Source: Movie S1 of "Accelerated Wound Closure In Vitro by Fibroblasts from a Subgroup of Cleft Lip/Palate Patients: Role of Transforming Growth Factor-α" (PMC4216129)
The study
The authors grow primary fibroblasts from lip tissue of infants with cleft lip/palate, taken during surgical closure of the lip at three months of age, and from foreskin of young boys for comparison. They scratch confluent cell layers and compare how strains from different individuals behave in this in vitro wound assay.

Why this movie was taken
It is one of two live-imaging movies of cleft lip/palate strains, made to follow individual cells after scratching. This one shows strain XB. A cell-free strip was made with a cut pipet tip. Single panel, greyscale transmitted light (phase-contrast appearance), no fluorescent marker; no added drug is mentioned. 10x objective, 37°C, 10% CO2. The methods state one image every 2 min for 24 h; the file has about 290 frames, so it was probably subsampled (about 5 min per frame if it spans 24 h; unsure). No clock or scale bar is printed.

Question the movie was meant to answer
How do individual cells at the wound margin behave over 24 h, in terms of path length, directionality and division?

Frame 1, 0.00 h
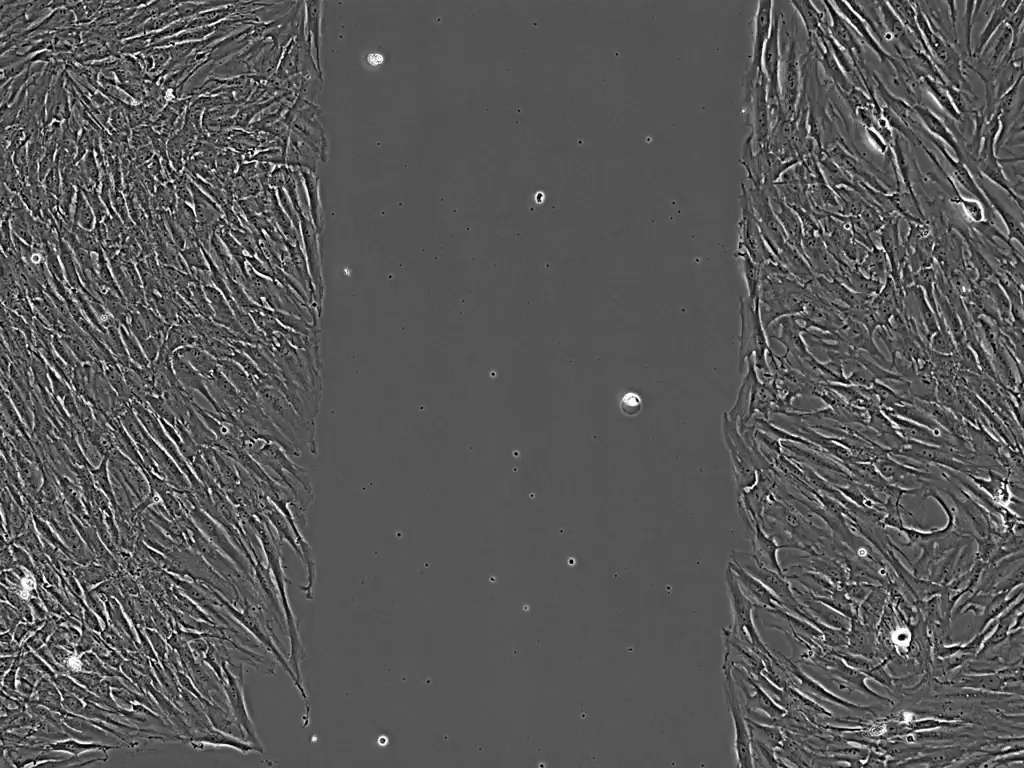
Primary lip fibroblasts from an infant with a cleft have grown into a confluent layer, and scratching has just split it into two sheets facing a bare strip. In such layers, fibroblasts crowd side by side as aligned spindles, and contact with neighbours restrains both their movement and their division. A free edge removes that restraint on one side. In other fibroblast wound assays, margin cells then extend Rac- and Arp2/3-driven lamellipodia, anchor them through integrins to the substrate, and pull forward by actomyosin contraction, moving more as loosely connected individuals than as a cohesive epithelial sheet. The movie asks how far and how straight these cells travel, and whether division helps fill the gap.

At this point the cells have not visibly begun to migrate. Both margins are nearly straight, with no broad lamellipodia reaching into the strip, and many edge cells still lie along or oblique to the cut, so they probably have to repolarise before crossing it. The cells are packed in swirling, aligned domains, more tightly in one sheet than the other. A notch in the denser sheet probably marks where cells were torn away. The few round, refractile bodies in the gap are probably detached cells; those within the sheets could be mitotic or dying, which one frame cannot settle.

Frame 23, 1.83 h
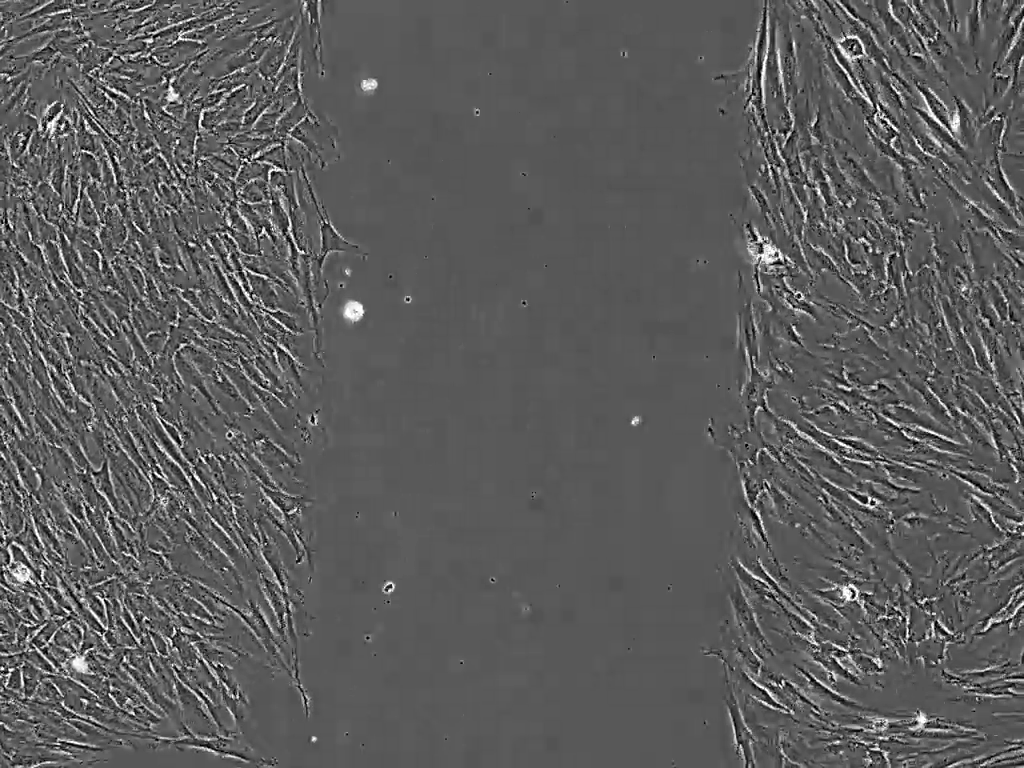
A few margin cells have begun to polarise into the bare strip, but the sheets have not advanced and the gap is about as wide as before. From about 0.9 h, scattered edge cells on both sides push out thin processes or ragged fans. The clearest, in the denser sheet, became a branched cell reaching across the margin by 1.5 h. Neighbours still lie along the cut, so escape starts cell by cell, probably as local Rac-driven protrusion wins adhesion to the substrate.

The layer is also still proliferating, even at the wound edge. One refractile cell in the looser sheet becomes two-lobed by 0.42 h and flattens as parallel spindles by 0.66 h; another brightens and flattens similarly without resolved daughters. At the looser margin, an edge cell rounds by 1.5 h and is a bright, irregular body with two dark centres at 1.74–1.83 h, as expected for a dividing cell. Confluence had therefore not fully arrested division. Cells dividing this early were probably already in S or G2 when scratched, so wounding need not have triggered them. Most round bodies in the gap drifted or vanished, confirming they are detached.

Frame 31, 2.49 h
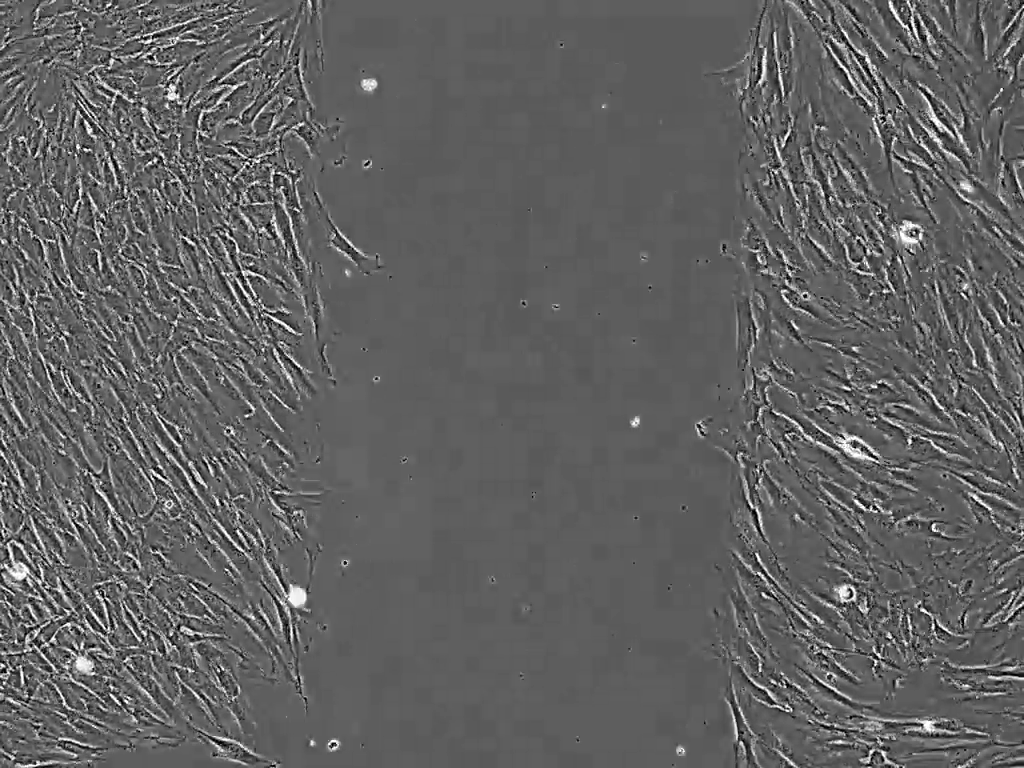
The first escaping cell has settled on a single front. Over 40 minutes, the branched fibroblast at the denser sheet's margin lost its multipolar outline and became a slim spindle, its leading end further out and its tail still reaching back to the edge. Probably one Rac-driven protrusion won out while Rho-driven contraction withdrew the others, the usual step before persistent fibroblast migration. It heads obliquely, partly along the cut. Elsewhere both margins only probe with fine processes or small fans, and the gap has barely narrowed.

Division continues in the looser sheet. The margin cell that had just split loses its refractile form by 2.08 h, and flat cells respread in its place at the edge, so mitosis costs it little time there. Another cell, deeper in, brightened irregularly and then flattened within about half an hour, consistent with mitotic exit. Two further cells have since shortened or rounded. The bright sphere sliding along the denser margin drifts with nearby debris, so it is a floating cell carried by medium flow, not a migrating fibroblast.

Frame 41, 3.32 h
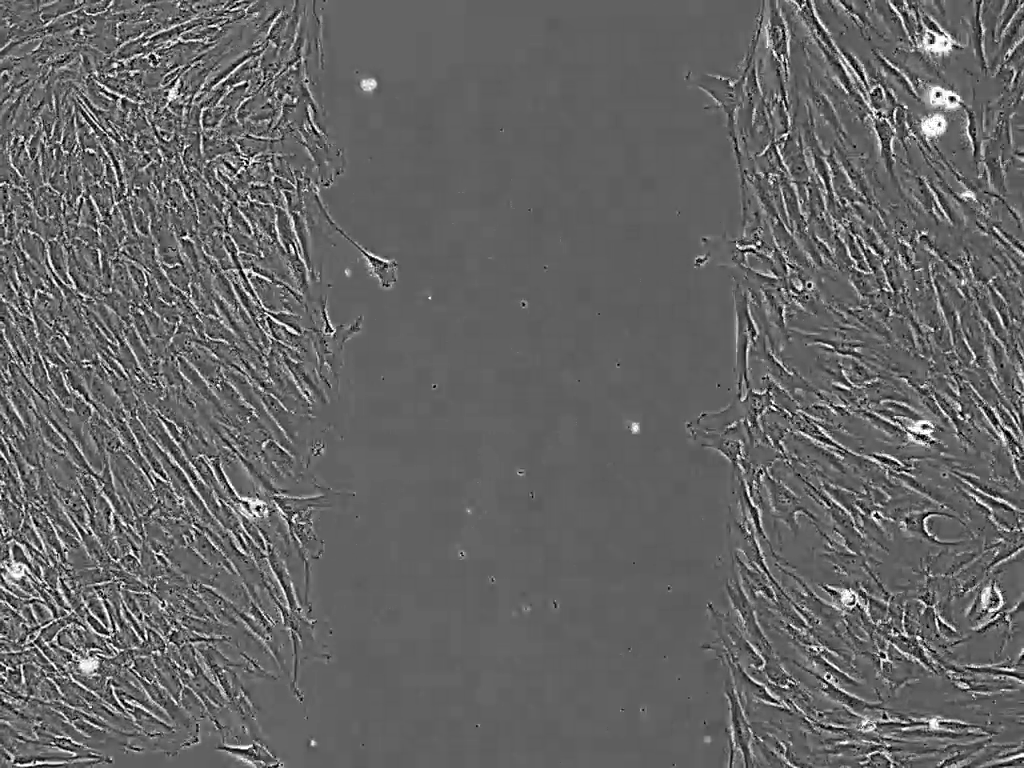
Margin fibroblasts on both sides are now building adherent fronts, still separately from one another. In the looser sheet, three sites that earlier only probed have spread into broader fans, and new branched processes reach from the denser edge. The escaped cell advances only modestly: its front widens into a compact fan while its tail stretches into a thin thread still held at the margin. Traction at the front is probably outpacing release of rear adhesions, which may limit its speed. The gap remains almost unchanged.

Division is now frequent. In the looser sheet, one refractile cell splits into paired bodies by 2.66 h and another becomes two-lobed by 2.74 h; both then flatten. A cluster of three neighbours rounds up together, and two of them are doublets by 3.32 h. The denser sheet divides too: a cell near its margin rounds by 2.74 h, is paired by 3.16 h and is respreading by 3.32 h. So soon after scratching, this probably reflects cells already cycling.

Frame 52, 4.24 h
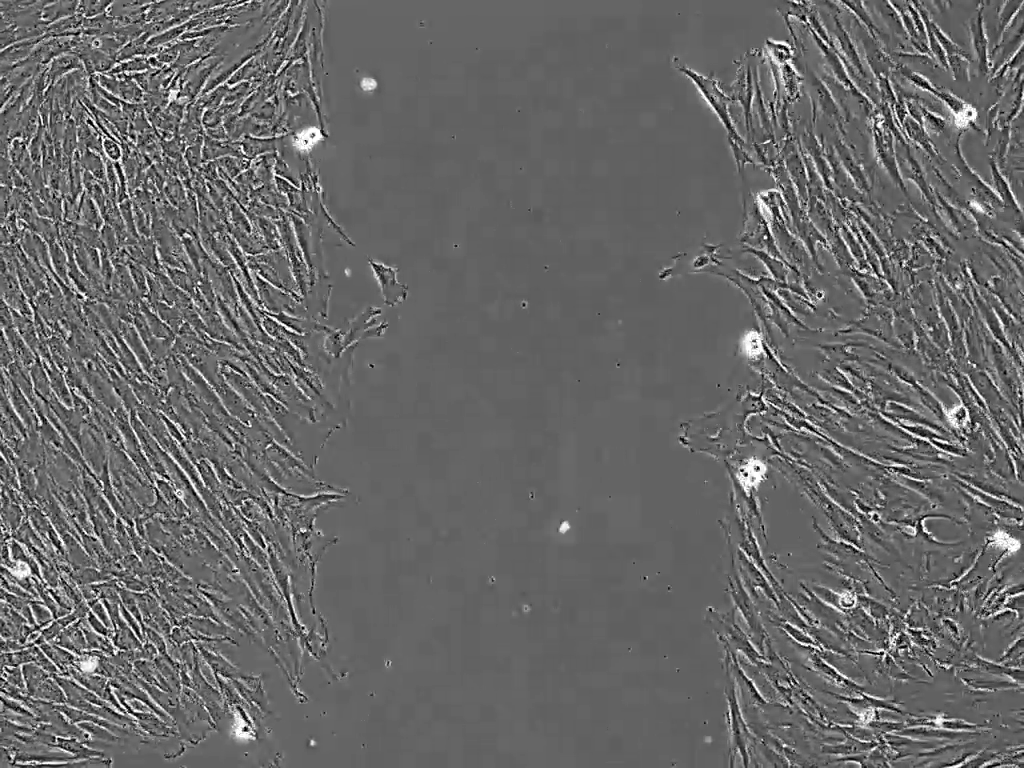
Several fibroblasts at both wound margins now divide at once, so edge cells are alternating between migration and mitosis. In the looser sheet, an edge cell rounds by 3.65 h, forms a pair by 4.07 h and is respreading by 4.24 h. Two more edge cells round beside the broad fan. The lower one leaves bare substrate behind the remaining spindles and is becoming lobed, so mitosis can briefly loosen the margin. In the denser sheet, one edge cell rounds and shows two dark centres by 4.24 h, while another near the margin has rounded. Mitotic entry probably dismantles focal adhesions (PMC9106588) while RhoA-driven cortical tension rounds the cell, suspending its crawling. Such early divisions still fit cells already in G2.

Their interphase neighbours keep extending: two looser-margin fronts lengthen, and a denser-margin fan broadens. The escaped cell's tail breaks by 3.57 h, leaving its outer part stranded on the substrate while the body stays compact and moves little, mostly along the cut. Losing the tether therefore brings no immediate advance. The gap narrows only locally.

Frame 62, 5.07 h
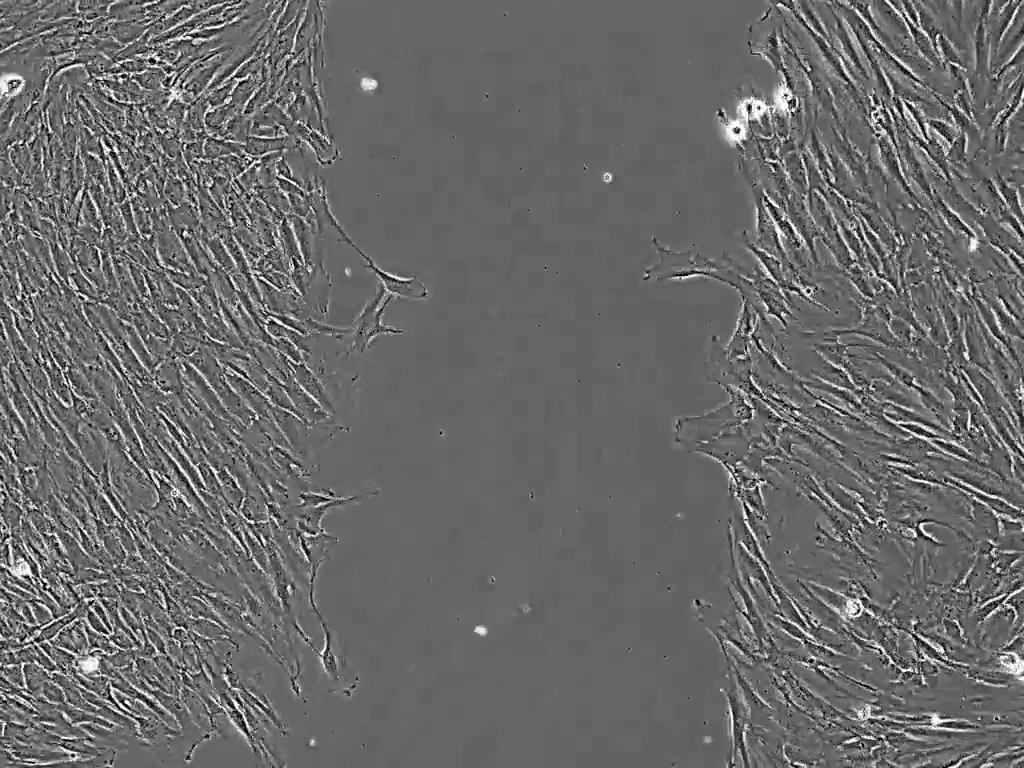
Mitosis now passes quickly through the looser margin, and the daughters rejoin the edge. The two edge cells flanking the broad fan finish dividing: the lower is flattening by 4.40 h, and the upper forms a pair, then respreads. A third margin cell is round by 4.40 h, paired by 4.82 h and nearly flat by 4.90 h, so division costs it well under an hour of crawling. Rounding can also cancel an advance: a long spindle reaching into the strip withdraws into a sphere between 4.65 and 4.73 h, joining a row of round cells. One of its neighbours in the row already has two dark centres by 5.07 h, so mitosis is the likely reason for the withdrawal.

At the denser margin, two divided edge cells respread, one with a small fan outward. A second emerging cell touches the escaped cell by 4.57 h. The escaped cell then re-extends a fine process back along the line of its stranded tail by 4.82 h, restoring a thin link to the sheet; adhesive remnants may have guided it. Lower down, another cell emerges behind a fan, trailing a slender tail. Overall closure remains slight.

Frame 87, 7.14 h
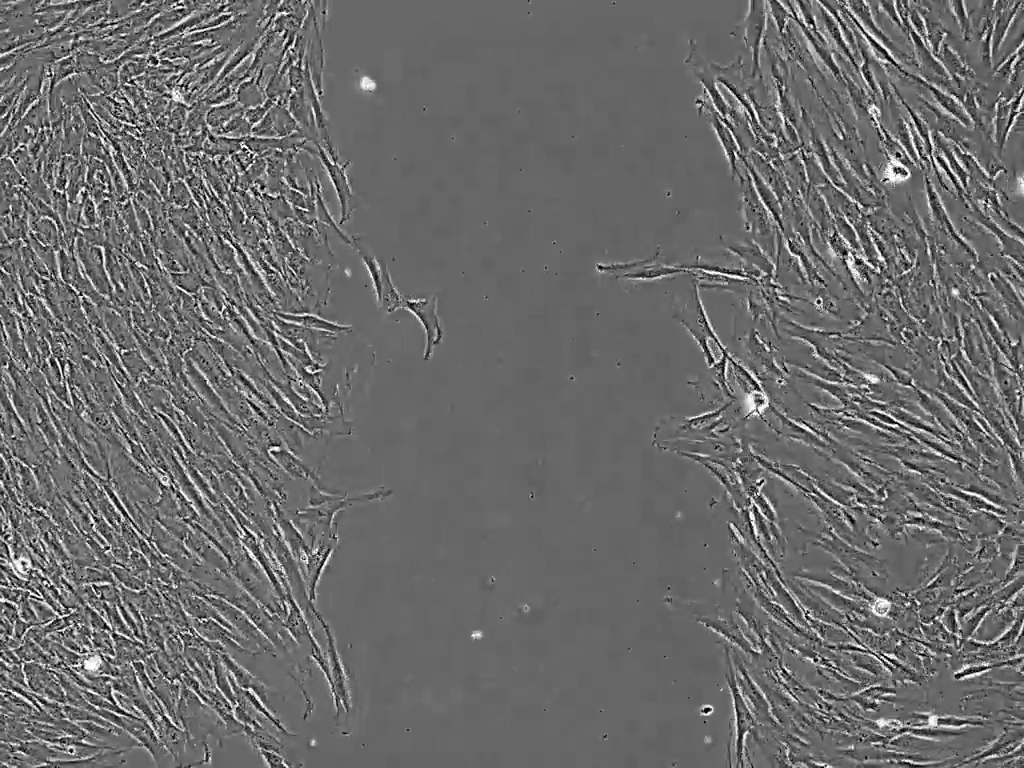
The looser sheet now catches up, gaining more ground than the denser one as its margin fibroblasts turn probing into sustained, outward-directed crawling. The long edge cell there slims into a spindle and pushes steadily further into the strip, with a second spindle lined up behind it; the follower may be using the leader as a guide. Above it, the withdrawn spindle divides too: the sphere shows paired dark centres by 5.31 h, and the whole row is elongated or flat by 5.73 h. Spindles there then advance past the old edge.

At the denser margin, the escaped cell's renewed link to the sheet breaks by 5.73 h, its second rear release. It stays against its companion, turns parallel to the cut and gains little ground, while the companion links back to the sheet by a thin process. Repeated contact may be redirecting their protrusions. Lower neighbours also elongate mainly along the edge.

Division continues in the looser sheet, with a paired round cell at 6.48 h and newly rounded cells near and behind its margin at 7.14 h.

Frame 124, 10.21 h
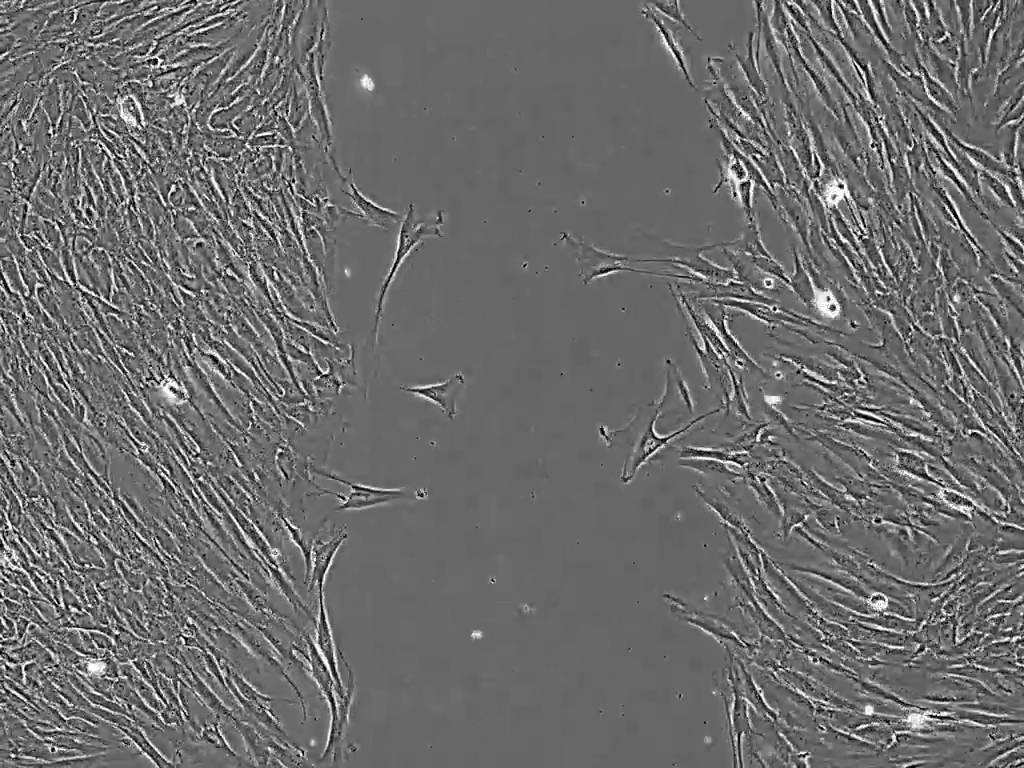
Margin fibroblasts are now closing the gap by dispersing as individuals, and the denser sheet has joined in, while the packed margins behind have barely moved. The escaped cell and its companion part abruptly between 7.14 and 7.22 h. The escaped cell first stays parallel to the cut, then turns by 8.47 h and crawls outward with a broad front and narrow tail. The companion recoils by 7.47 h into a bright body on its tether to the sheet, respreads without dividing, frees itself by 8.06 h and stretches along the edge, trailing a long tail. This resembles contact inhibition of locomotion, in which colliding fibroblasts can recoil suddenly as shared tension is released (PMC4398973) and then repolarise elsewhere. Lower down, another cell straightens into the strip.

In the looser sheet, the leading spindle advances slowly and widens its front, with cells still behind it. The broad fan below gives way to a branched cell that moves outward while remaining tethered.

Division continues without breaking this margin: one rounded cell splits by 7.56 h and flattens by 8.14 h, and another pairs at 9.72 h and becomes parallel spindles by 10.21 h. Cells in S phase at scratching could still account for these mitoses.

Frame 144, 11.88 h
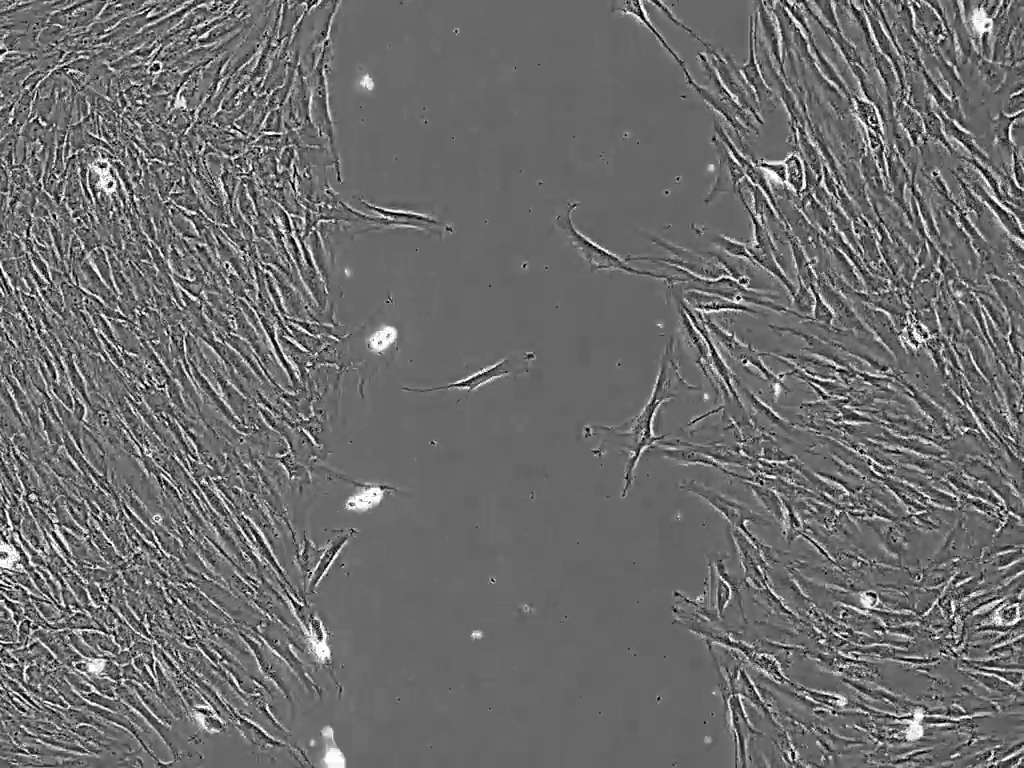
Mitosis is now interrupting migration among the denser sheet's pioneers. The companion cell, still elongated at 10.96 h, is round by 11.04 h. Its body recoils toward its former tail, so the front probably released first while the tail and retraction fibres kept hold, and it becomes a two-lobed pair with two dark centres by 11.63–11.88 h. The straightened cell below slims and lengthens until 11.29 h, rounds by 11.38 h and is paired by 11.88 h, leaving fine threads fore and aft. Two edge spindles lower down also contract: the upper is round by 11.29 h, two-lobed by 11.63 h and already flattening, while the lower has only just rounded. These cells could still have been cycling when scratched.

Closure in this sheet therefore rests on fewer cells, and the bare area hardly changes over the interval. The escaped cell changes from a fan to a spindle and moves further outward, now well clear of its neighbours. Above it, an edge cell extends straight out once the companion withdraws, perhaps freed from contact inhibition. The looser sheet's leading spindle and branched cell mostly reshape their fronts with little net gain, while division continues behind them.

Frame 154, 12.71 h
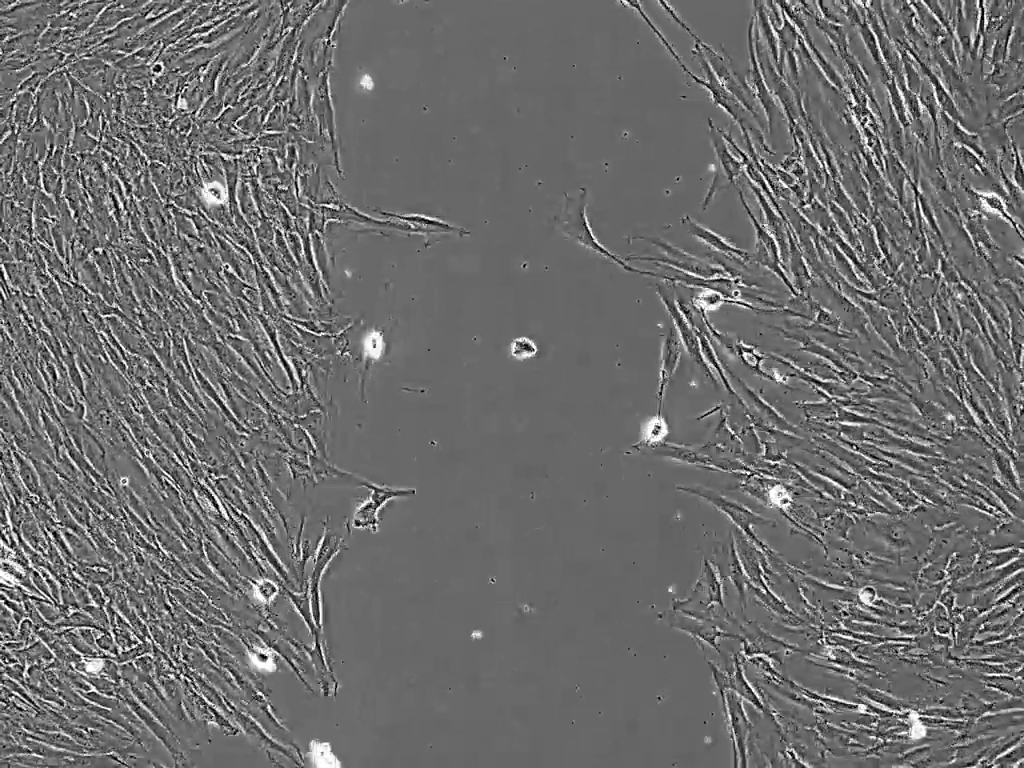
Contraction and mitosis have now halted the most advanced fibroblasts on both sides, so closure has largely paused: the bare area stays near three quarters of its starting value. The escaped cell crawls outward with a compact fan until 12.29 h, then its tail breaks by 12.37 h, leaving a thread on the substrate, and the body springs into a small, irregular form. Sudden rear release explains this better than mitosis, since the cell is dark and angular rather than a bright sphere. The looser sheet's branched cell loses its outward arms between 12.12 and 12.46 h, its body rounding back toward the margin; mitotic entry is likely, but it has not divided. The companion's daughters have not respread and now overlap as one refractile mass.

Recovery also begins. The denser sheet's straightened cell has divided, and its daughters respread by 12.71 h: one reaches outward where the front thread lay, while the other stays nearer the margin. Retained retraction fibres probably guide this, restoring direction after division. The daughters of the edge spindle below have flattened along the edge. The spindle above the companion gains some ground.

Cells behind both margins keep rounding. At 12 h, these may include cells that were in early S or late G1 at scratching.

